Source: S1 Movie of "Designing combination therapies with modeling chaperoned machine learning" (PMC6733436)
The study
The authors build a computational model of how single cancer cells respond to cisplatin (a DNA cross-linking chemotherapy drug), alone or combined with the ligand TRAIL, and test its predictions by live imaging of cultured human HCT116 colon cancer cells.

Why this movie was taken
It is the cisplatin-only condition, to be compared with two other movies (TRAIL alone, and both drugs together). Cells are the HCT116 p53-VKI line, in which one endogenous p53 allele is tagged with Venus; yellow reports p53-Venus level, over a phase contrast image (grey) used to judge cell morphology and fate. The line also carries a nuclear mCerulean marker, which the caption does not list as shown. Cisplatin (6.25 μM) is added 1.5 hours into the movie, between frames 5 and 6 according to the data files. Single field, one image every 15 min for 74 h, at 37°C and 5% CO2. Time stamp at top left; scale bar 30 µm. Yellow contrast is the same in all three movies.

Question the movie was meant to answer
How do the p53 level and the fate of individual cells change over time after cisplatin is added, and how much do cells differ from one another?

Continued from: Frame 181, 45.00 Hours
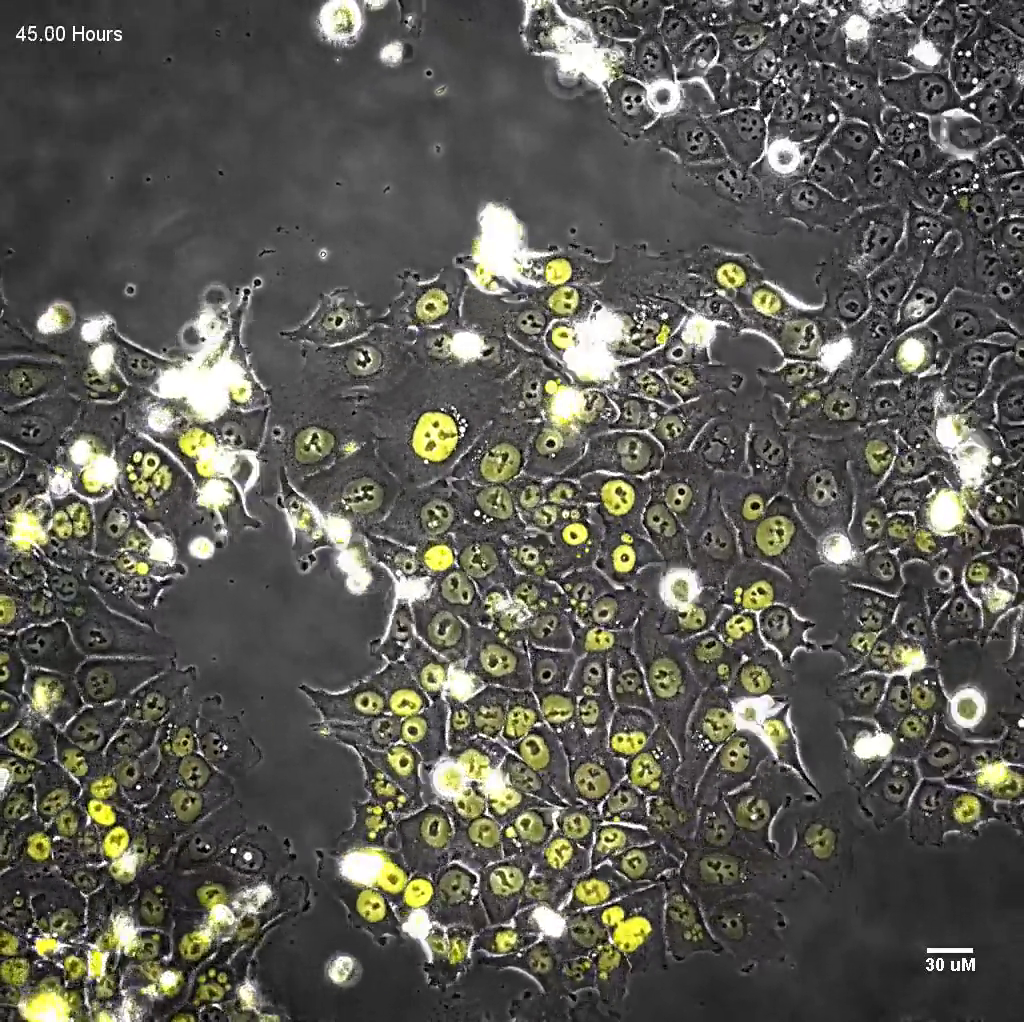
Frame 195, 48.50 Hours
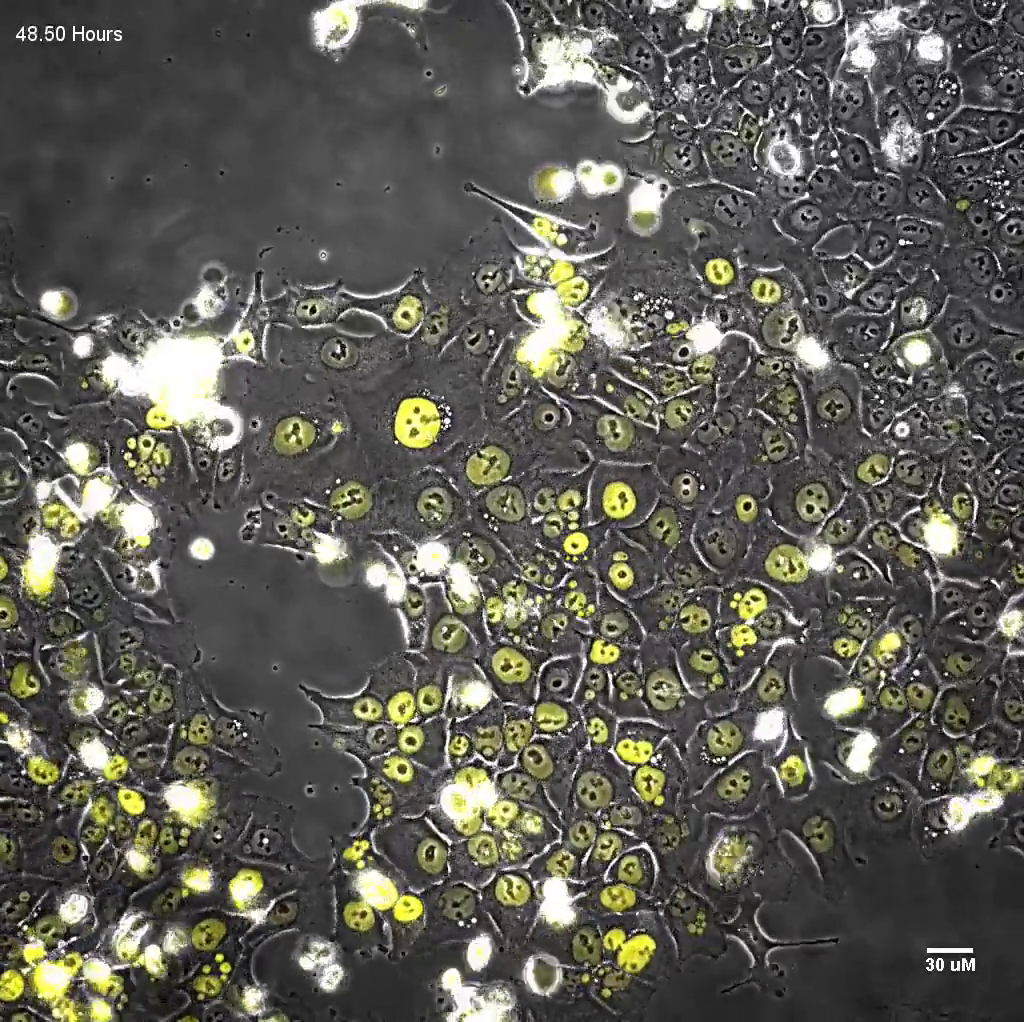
The damaged population is still attempting division and rebuilding contacts, and rounded cells are not necessarily lost. At the central colony's upper edge, part of the refractile mass recovers: by 46.25 h at least one elongated cell with several small p53-positive nuclear bodies extends from it and persists. The loose rounded bodies beside it drift apart, their fates open.

Near the lower-right margin, a flat p53-positive cell rounds by 46.0 h and is spreading again by 48.5 h, still rough and granular. This would fit a prolonged mitosis ending without clean chromosome separation, but early blebbing remains possible. A p53-bright cell below the giant nucleus contracts from 47.5 h and is a compact refractile ball by 48 h, fate unresolved, while a lower-edge cell retracts into branched processes.

Survivors keep spreading: the central colony bridges to its left-hand neighbour and closes more of the right-hand gap. The giant nucleus remains bright and intact, so sustained p53 still has not committed that cell to death.

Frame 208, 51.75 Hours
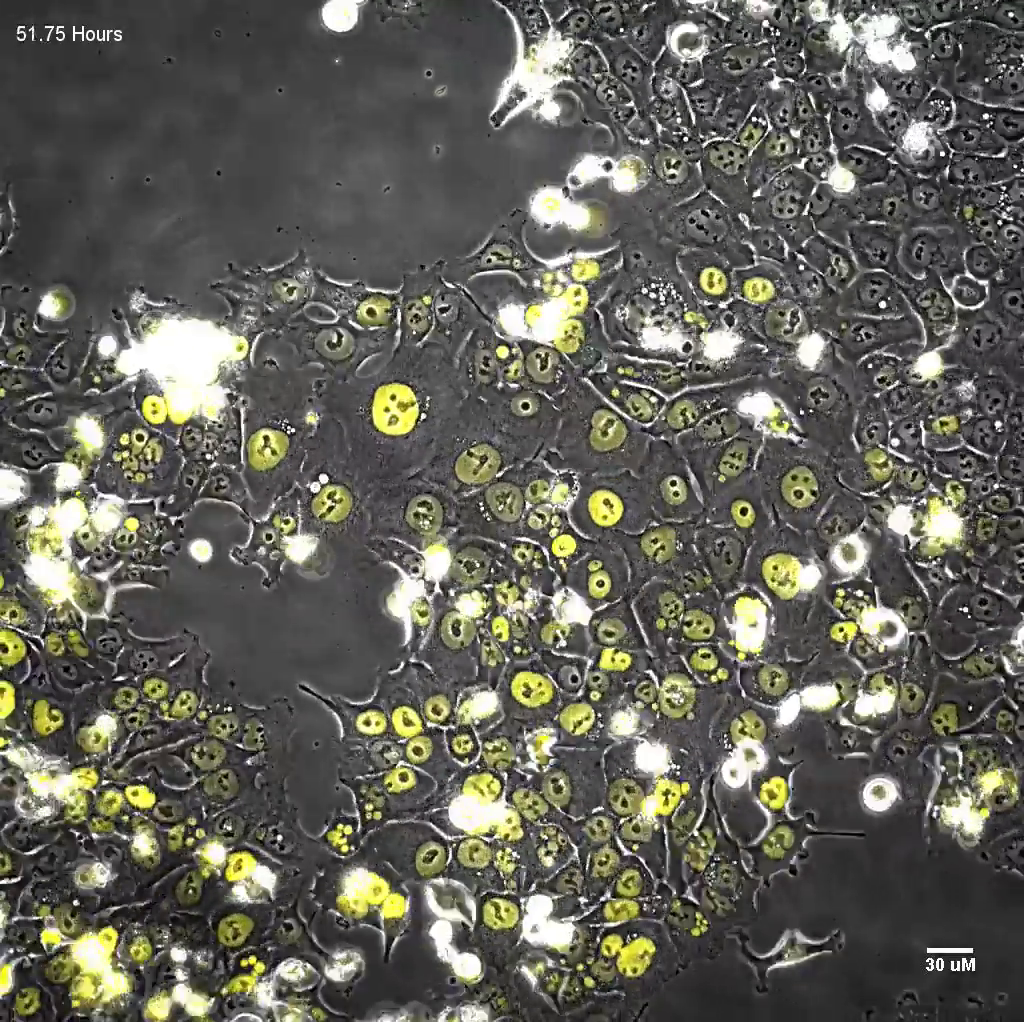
Two populations now behave differently: p53-faint cells divide, while several p53-bright cells round or collapse. In the left-hand colony, a p53-faint edge cell rounds by 49.0 h, elongates at 49.5 h and is flat again by 50 h. Two more round at about 50 to 50.25 h, become two-lobed and lie flat by 51 h. Such brief, smooth episodes fit completed mitosis. Cells that never built strong p53 probably escape p21 arrest.

Nearby, a rounded cell has become a rough, fragmented, partly Venus-positive mass by 50 h that never re-spreads, consistent with apoptosis. The p53-bright cell that contracted below the giant nucleus stays compact and refractile throughout, so it too is probably dead.

The granular lower-right cell stays rough until about 50.75 h, but by 51.75 h a flat cell with several small p53-positive nuclear bodies lies there. If it is the same cell, this favours faulty mitotic exit over early death. A central p53-bright cell that already had several nuclear bodies rounds up from 49.5 h and stays round, its fate open.

Adhesion fails locally: the lower-right margin retracts and a gap widens, while the branched cell stretches toward the colony at 51.25 h and then shortens, isolated. The giant nucleus remains bright and intact.

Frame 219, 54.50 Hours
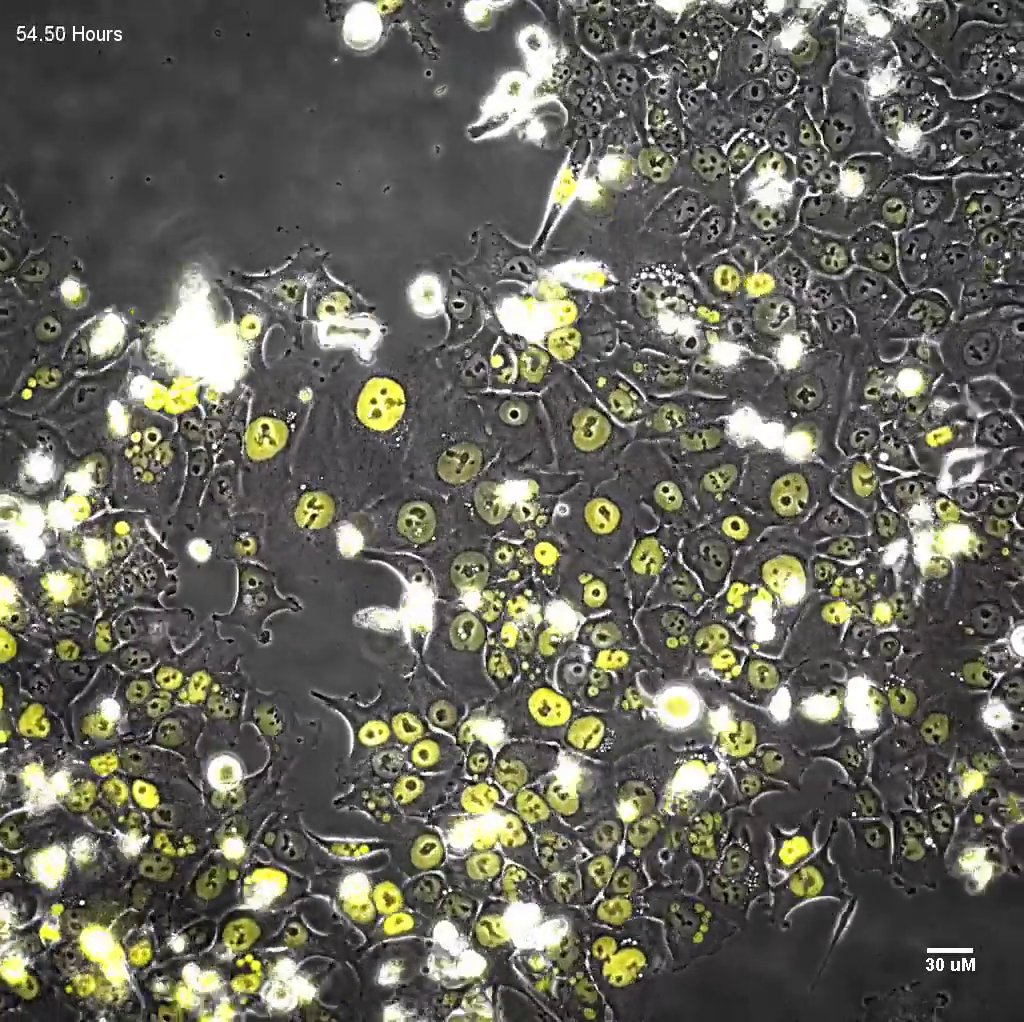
The damaged cells are still entering rounding episodes that end in opposite ways. In the right-hand gap, a smooth round cell becomes a two-lobed pair by 52.25 h and flattens by 52.75 h. A second weakly p53-positive cell nearby, two-lobed at 51.75 h, spreads as two daughters by about 52.5 h, so cytokinesis still succeeds in some cells. The central p53-bright rounded cell left unresolved in my last note partly re-spreads by 53.5 h as a cluster of small p53-positive nuclear bodies beside a refractile remnant, consistent with faulty mitotic exit. By contrast, another p53-bright cell nearer the lower margin rounds, turns rough and blebbing by 53.5 h and has not re-flattened, so it is probably apoptotic.

Rounding continues: a broad, granular p53-positive cell, flat at 53.5 h, is fully round by 54.5 h, perhaps entering mitosis late.

One loose p53-positive body between the top and central colonies stretches into a spindle by 52.75 h and bridges them, so detached rounded cells can survive and re-attach. The giant nucleus remains intact.

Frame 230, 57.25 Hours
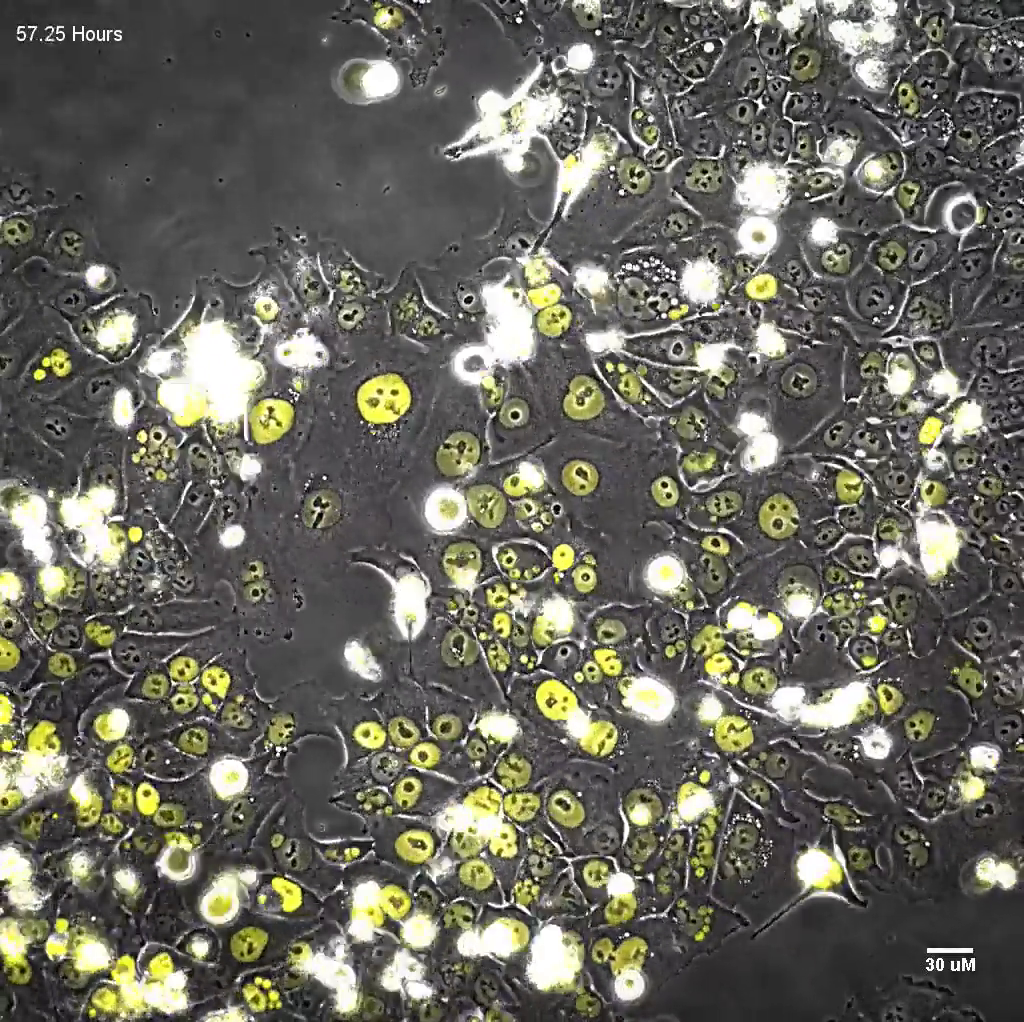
The damaged cells are still diverging, even between immediate neighbours. Of two adjacent p53-bright cells at the lower border of the top colony, one becomes a rough, refractile mass between 55.0 and 55.5 h and never re-flattens, probably apoptosis, while its neighbour stays attached and p53-bright. So quick a collapse after such a long p53 rise suggests a switch-like death step, such as mitochondrial permeabilisation.

p53 can also fall: one large, flat nucleus below the giant nucleus dims markedly while staying spread. Because the giant nucleus remains bright, illumination is an unlikely cause; renewed MDM2-driven degradation is plausible.

Late rounding continues at different p53 levels. A p53-faint cell in the top colony and two p53-positive central cells round by about 56 h and remain smooth, consistent with mitosis. The broad cell rounded at 54.5 h has not re-spread, and only elongates at 57.25 h, perhaps after mitotic delay. At the lower-right margin, a p53-bright cell contracts onto branched processes, its fate open.

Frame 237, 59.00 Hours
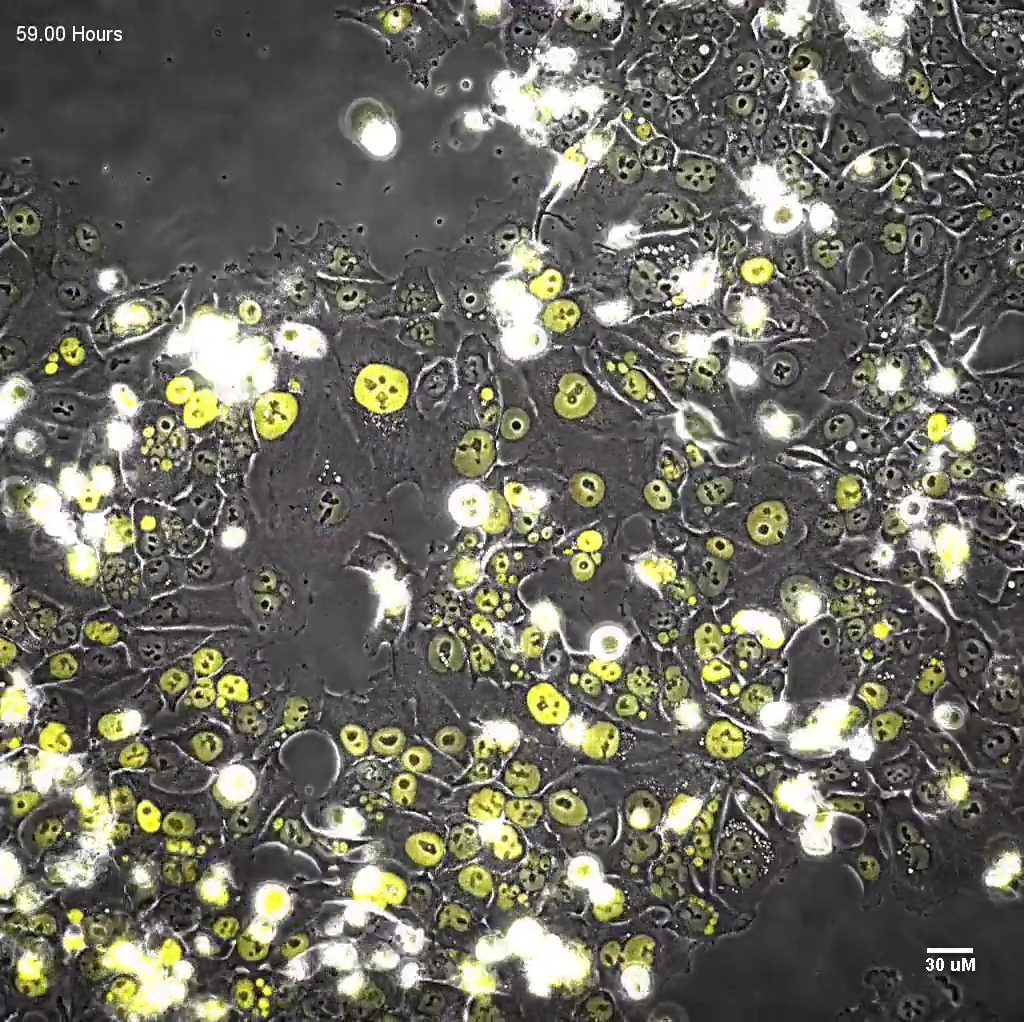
Some damaged cells still complete division, and the cleanest examples have little p53. Next to the giant nucleus, a p53-faint rounded cell becomes two lobes by 57.5 h and flattens around 58 h, and by 59 h two ordinary-looking, p53-faint nuclei lie there. The round cell at the right of the top colony also flattens within about 45 minutes. Such cells may have repaired enough adducts, or never built a strong p53-p21 arrest.

A p53-positive cell fares differently. The broad cell rounded since 54.5 h branches and re-spreads around 58 h, apparently leaving a cluster of small p53-positive bodies, which favours delayed, faulty mitosis. High p53 does not prevent rounding either: near the lower-left, a cell with a bright, lobed nucleus rounds by 58.75 h, its fate open.

At the lower-right margin, the branched p53-bright cell loses its processes by 58 h and ends as rough, rounded material against the colony, possibly dying. The giant nucleus persists.

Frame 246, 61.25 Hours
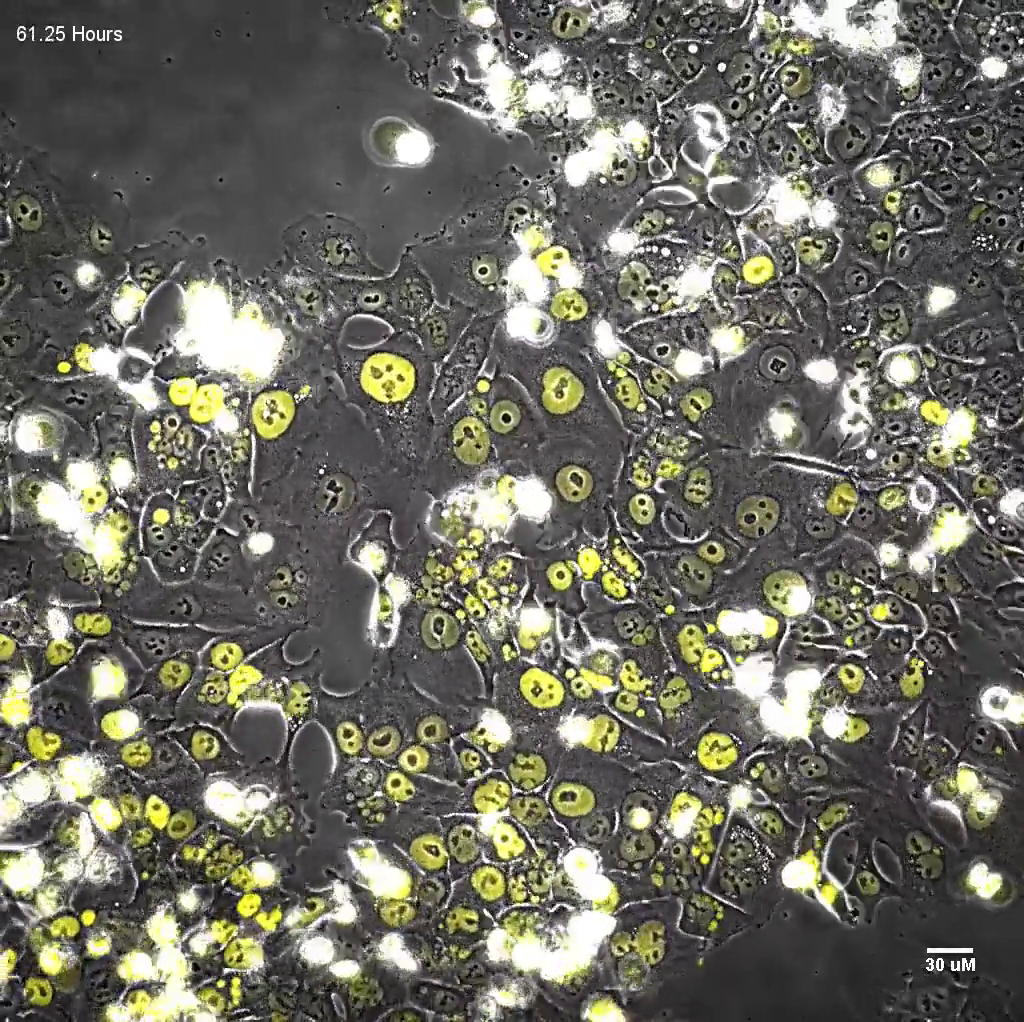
Cells are still entering mitosis nearly 60 hours after cisplatin, and many p53-positive ones probably leave it with scrambled chromosomes. The lower-left cell left unresolved at 58.75 h flattens after 59.5 h and apparently leaves several small, p53-bright nuclear bodies. Nearby, a p53-faint cell is round by 59.5 h, elongates into two lobes by 60.25 h and spreads by about 61 h, apparently with small nuclear bodies. Such short rounding, against over three hours in the broad cell, suggests variable mitotic delay. Multipolar division or lagging chromosomes could both produce these micronuclei.

Two p53-positive central cells that rounded by about 56 h show how long the delay can be. One is flat again by about 60 h with several bright nuclear bodies. The other stays smoothly round until 60.5 h, then loosens at 61 to 61.25 h into granular cytoplasm with small p53-positive bodies, so it is probably leaving a mitosis of some five hours. A rough, refractile mass beside it hides an adjacent p53-positive nucleus, whose fate is open.

In the top colony, a p53-faint cell splits into two lobes at 60.0 h and flattens, while a weakly p53-positive cell rounds by 60.25 h and is lobed by 61.25 h, with gaps opening around it; its division is not yet certain. Survivors cover much of the right-hand gap, and the giant nucleus remains intact.

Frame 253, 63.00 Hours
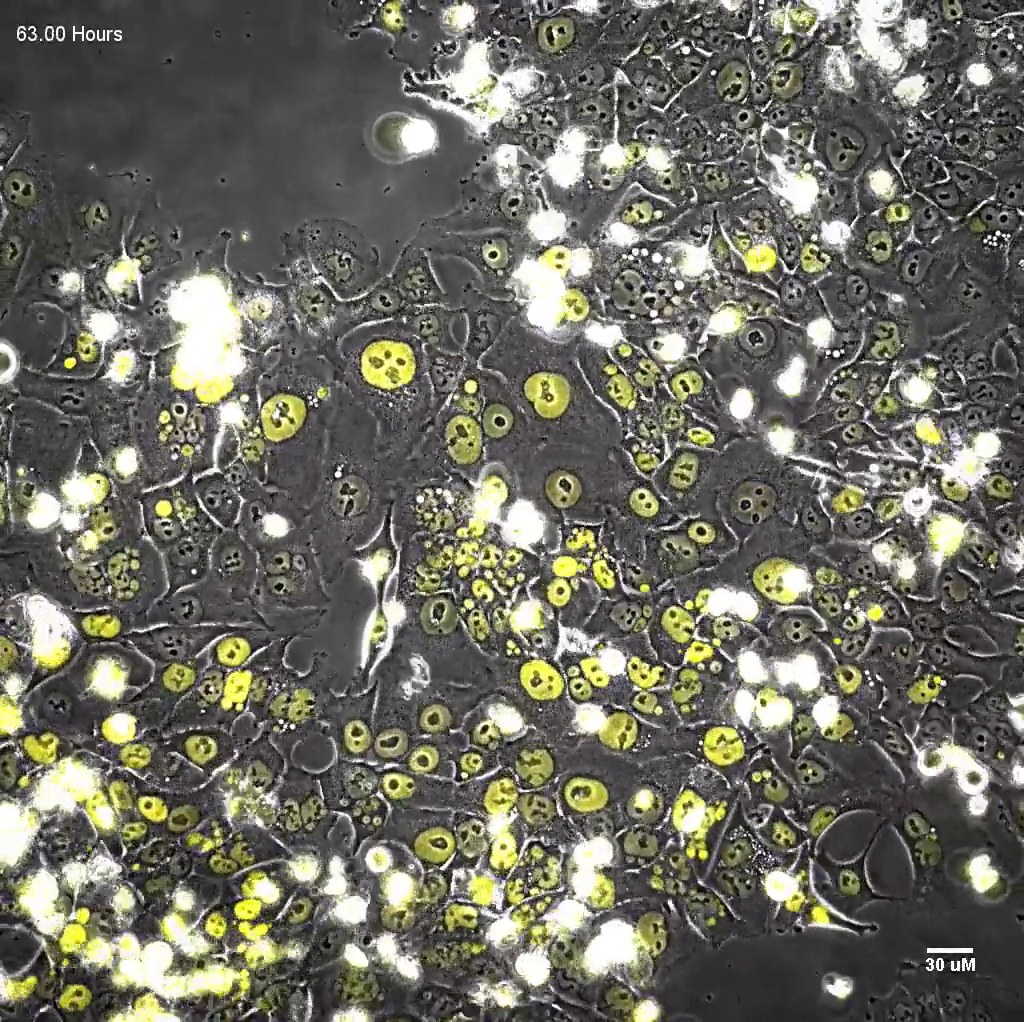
The damaged cells keep recovering from rounding, so several apparent collapses prove reversible. At the centre, the long-rounded cell is flat by about 62 h as granular cytoplasm holding many small p53-positive nuclear bodies, which fits slipping out of mitosis without separating its chromosomes. The refractile mass beside it shrinks, and by 63 h the hidden p53-positive nucleus is visible again next to a compact remnant that may be dead. In the top colony, the lobed cell flattens by about 61.75 h and its surrounding gaps close, consistent with mitotic exit, though I cannot assign two daughters confidently. To its lower right, a cell rounded since about 56.5 h gives way to flat, granular cells by about 61.5 h, another re-spreading.

Neighbours also close most of the oval gaps in the lower central sheet, while the lower-right margin opens wider ones. A long-attached p53-bright cell in the top colony stays spread. The giant nucleus remains intact and only slightly below its peak, so adhesion and p53 level still do not move together.

